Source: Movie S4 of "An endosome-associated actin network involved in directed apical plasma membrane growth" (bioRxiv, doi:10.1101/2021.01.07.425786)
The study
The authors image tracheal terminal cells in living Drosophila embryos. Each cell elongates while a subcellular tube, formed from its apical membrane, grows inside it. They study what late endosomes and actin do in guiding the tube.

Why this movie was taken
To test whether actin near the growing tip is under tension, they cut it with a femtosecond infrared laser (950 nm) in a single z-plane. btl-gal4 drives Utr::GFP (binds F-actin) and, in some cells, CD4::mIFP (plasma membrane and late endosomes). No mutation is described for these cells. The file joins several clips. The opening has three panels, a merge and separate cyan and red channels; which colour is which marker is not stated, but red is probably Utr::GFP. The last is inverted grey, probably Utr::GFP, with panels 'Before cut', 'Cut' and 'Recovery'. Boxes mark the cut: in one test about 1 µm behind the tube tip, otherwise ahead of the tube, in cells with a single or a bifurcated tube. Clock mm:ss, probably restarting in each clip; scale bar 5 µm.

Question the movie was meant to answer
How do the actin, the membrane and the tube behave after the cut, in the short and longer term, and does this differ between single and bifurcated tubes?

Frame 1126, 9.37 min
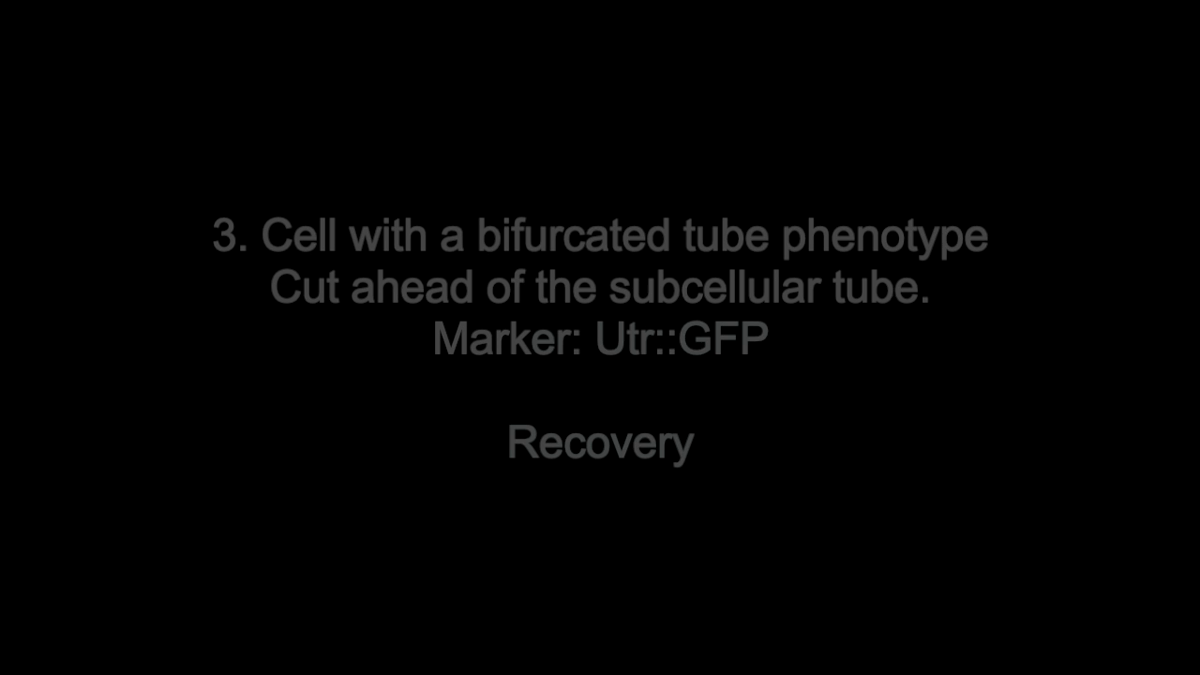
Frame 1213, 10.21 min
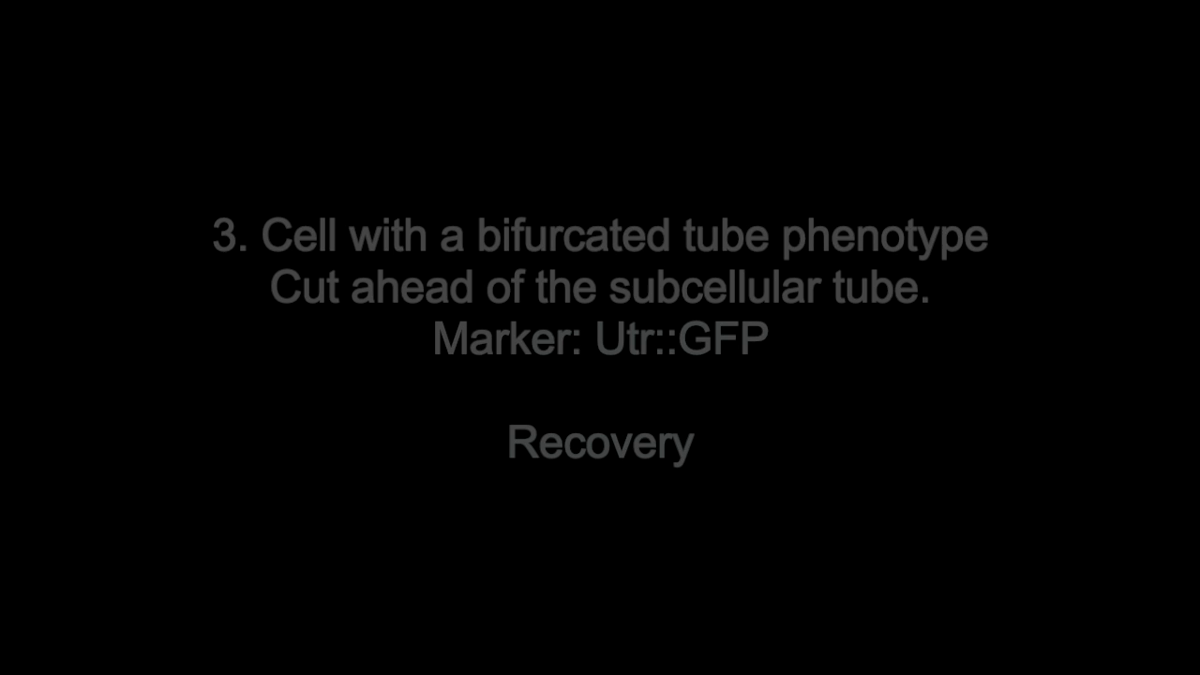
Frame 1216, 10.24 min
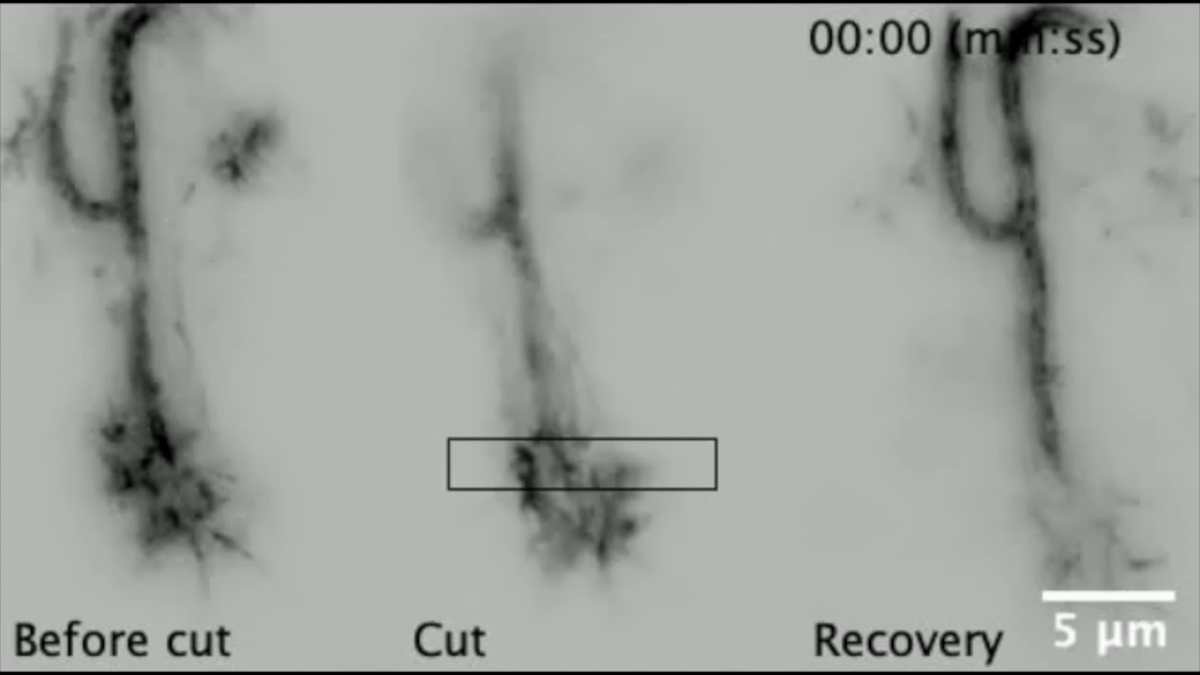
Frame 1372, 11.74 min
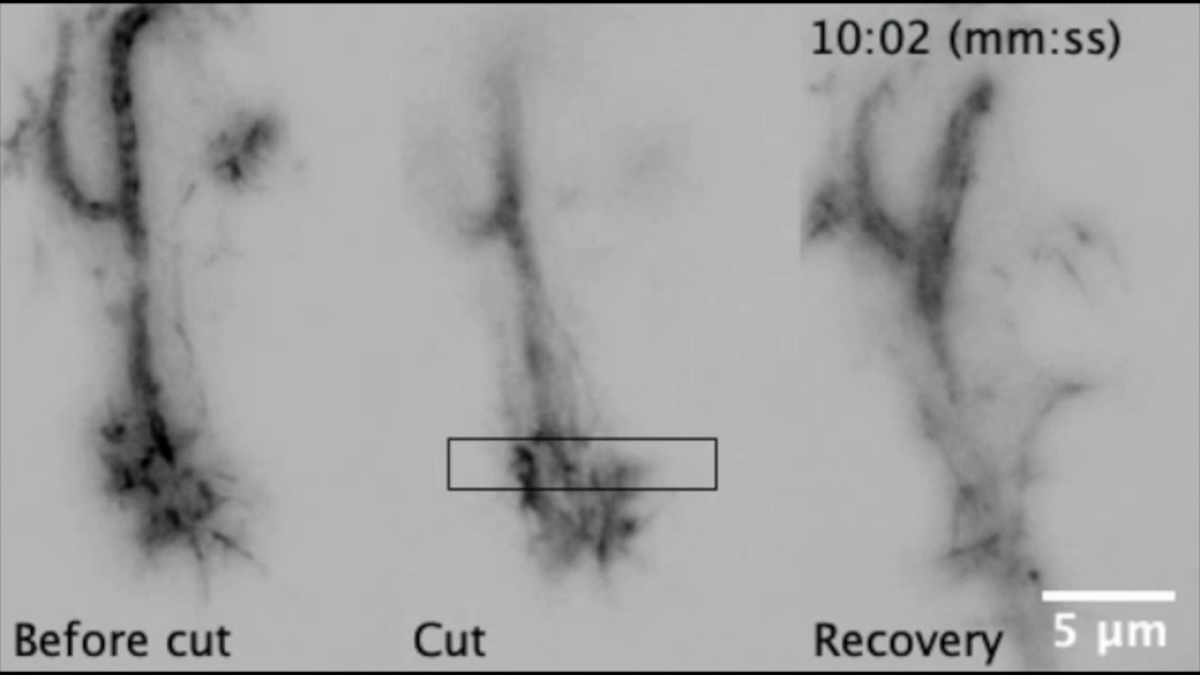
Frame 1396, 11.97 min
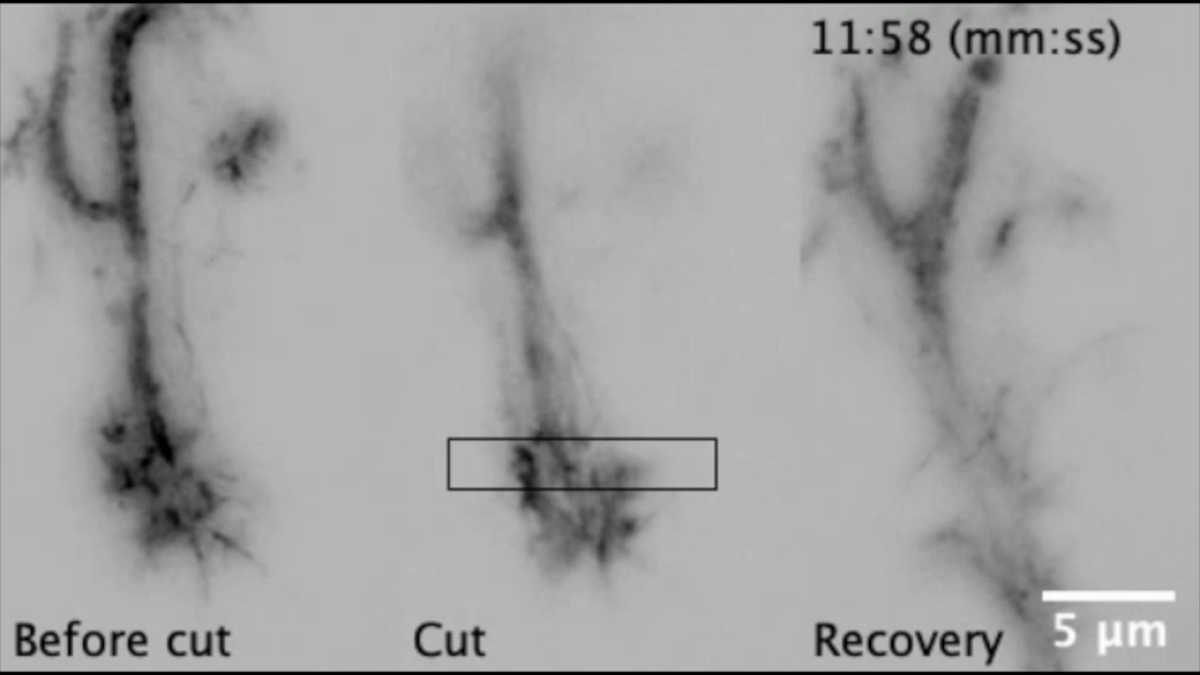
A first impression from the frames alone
The arm away from the cut reacts first: an F-actin swelling slides along it toward the fork. Frames: F-actin thickens near the end of the returning arm by about 2 min, the swelling then moves about 3 µm toward the fork leaving a thin tail, and only afterwards does the forward arm shorten abruptly. Inference: damage ahead of one arm may be passed to the other through shared lumen, membrane or cortex. A moving bulge with a thin tail resembles a retracting tubule whose membrane or fluid is pushed back to the junction, rather than a tug-of-war in which one arm gains what the other loses.

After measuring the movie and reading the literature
Uncut tube arm swells before both arms collapse
In one of the two laser-cut forked fly airway cells that could be examined, an F-actin-rich swelling near the end of the arm away from the cut slid toward the fork minutes before both arms collapsed together; whether the cut caused it is untested.

What is missing comes first. No uncut forked cell was filmed at this rate in the movies opened, so whether the cut causes this event cannot be tested here. The one pre-cut image does not settle it: by eye the end of the returning arm is pale and tapered, but the measured end-to-middle ratio is 0.99 to 1.37 depending on where the end is placed, overlapping the first recovery step. Of two cut forked cells that could be examined, one shows the event; the other, printed at three times, keeps its returning loop without a tip swelling.

Terminal cells of the fly trachea grow a tube inside a single cell. When the tube forks, one arm points forward and the other turns back. The cut was made ahead of the forward arm, and the paper reports that forward arms recover and then collapse minutes later.

In this cell the first conspicuous change is in the other arm. By 46 s of the recovery clip its end is 1.6 times as bright as its middle, and wider. The bright region then moves from 8.2 µm to 4.7 µm from the fork by 301 s and to 3.5 µm by 347 s, leaving a tail of up to about 3 µm. As a fraction of arm length it moves from 0.91 to 0.61 by 301 s, which uniform tilting would not produce. The forward arm shortens abruptly only after about 324 s, from 7.1 to 3.1 µm in 69 s.

Several measurements limit the first reader's account. Both arms shorten slowly and alike, about 15% by 301 s, while the fork moves toward a nearly still forward tip. The forward arm develops its own weaker inward-moving bulge. The fast collapse takes both arms in the same steps. F-actin signal rises about 1.5 to 1.8 times in all three limbs, and display saturation limits late amplitudes.

The movement and its order are seen. That the tube is drawn back with its coat piling up is inference, because no membrane, lumen or myosin marker is shown. A message from arm to arm is not supported over a cell-wide cause. Since the paper calls secondary branches transient, spontaneous withdrawal remains a serious rival.

The paper prints this cell only at 0 and 10 min. What it leaves unreported is the swelling and the joint collapse; my searches found no report of either in a subcellular tube. The deciding test is the authors' three other cut forked cells, and uncut forked cells at 20-s steps with a membrane marker.

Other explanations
1. Spontaneous withdrawal of a branch that is transient anyway (about 25%). For: the paper calls secondary branches transient in control embryos; the pre-cut ratio overlaps t=0, so it may have begun before the cut. Against: the arm end looks pale and tapered before the cut and the ratio rises to 1.59 by 46 s. Not excluded.
2. Signal passed from the cut arm to the other through lumen, membrane or cortex (about 10%). For: order of events. Against: no marker, all limbs brighten together, Fig. S4B cell does not show it.
3. Rotation, foreshortening or tissue compression as the whole cause (about 12%). For: the fork moves about 43 px (1.6 µm) toward a nearly still forward tip by 301 s and both arms shorten about 15%; it may explain the slow shortening and some brightening. Against: z-projections; uniform foreshortening does not move a peak from 0.91 to 0.61 of arm length. Uneven tilt of the curved arm is not excluded.
4. Display or saturation artefact (about 3%). Against: background steady to a few percent; swelling measurable at 46 s with 0.04% of pixels saturated. Late amplitude is affected.
5. Laser damage or calcium-driven actin reset: a possible cause of the cell-wide rise, not an alternative to the movement. CaAR reverses in under 2 min; here signal rises for about 6 min, then falls.

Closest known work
Nearest: source preprint 10.1101/2021.01.07.425786 (opened). Same cell, same delayed collapse of the forward arm. Left as new: the moving swelling in the returning arm, that it precedes the collapse, and that both arms collapse in the same steps, all in one cell. The 2022 journal version was searched for and not found in the tools, so it was not checked.
PMC10366990 (opened, passages): laser cuts of Utr-labelled terminal cells; warns of damage from too much power; no forked-arm result in the passages read.
PMC7661041 (opened, passages): bifurcated lumens from Shot overexpression; how branches form, no retraction or ablation in the passages read.
PMC5140269 (opened, passages): laser ablation triggers a transient cell-wide actin shift in mammalian cells; similar in being global, faster, no travelling swelling.
PMC6605669 (opened, passages): actin assembly needed for C. elegans dendrite retraction; no tube; no rise in LifeAct in retracting dendrites.
PMC3240471 (abstract only): growth of one neurite often goes with retraction of neighbours.
PMC4401649 (abstract only): lumen collapse in vessel pruning, multicellular.
Retraction bulbs of neurites are a resemblance from general knowledge, not tested here.

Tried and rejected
Simple tug-of-war: rejected for this cell only, both arms shorten in the same steps. Arm shortening as the early sign: rejected, both shorten slowly alike. My earlier statement that the swelling is absent before the cut: withdrawn as a measurement, because the ratio depends on where the end is placed; the fall to 1,312 in the last micron may be path beyond the tube end. Peak search in a check picked a mid-arm spot at t=0 and near-fork spots at 324 and 370 s; replaced by the tip-restricted search in a check. The 347-s tail end is hand-placed and uncertain (arm 8.1 in a check, 7.7 µm). Single-tube cut cell as control: no swelling seen, but steps are 1 min, it never collapsed, and it was judged by eye. Movie S5 wash-RNAi cell: actin-rich tip, no inward-moving swelling in sampled frames; other genotype, slow sampling.

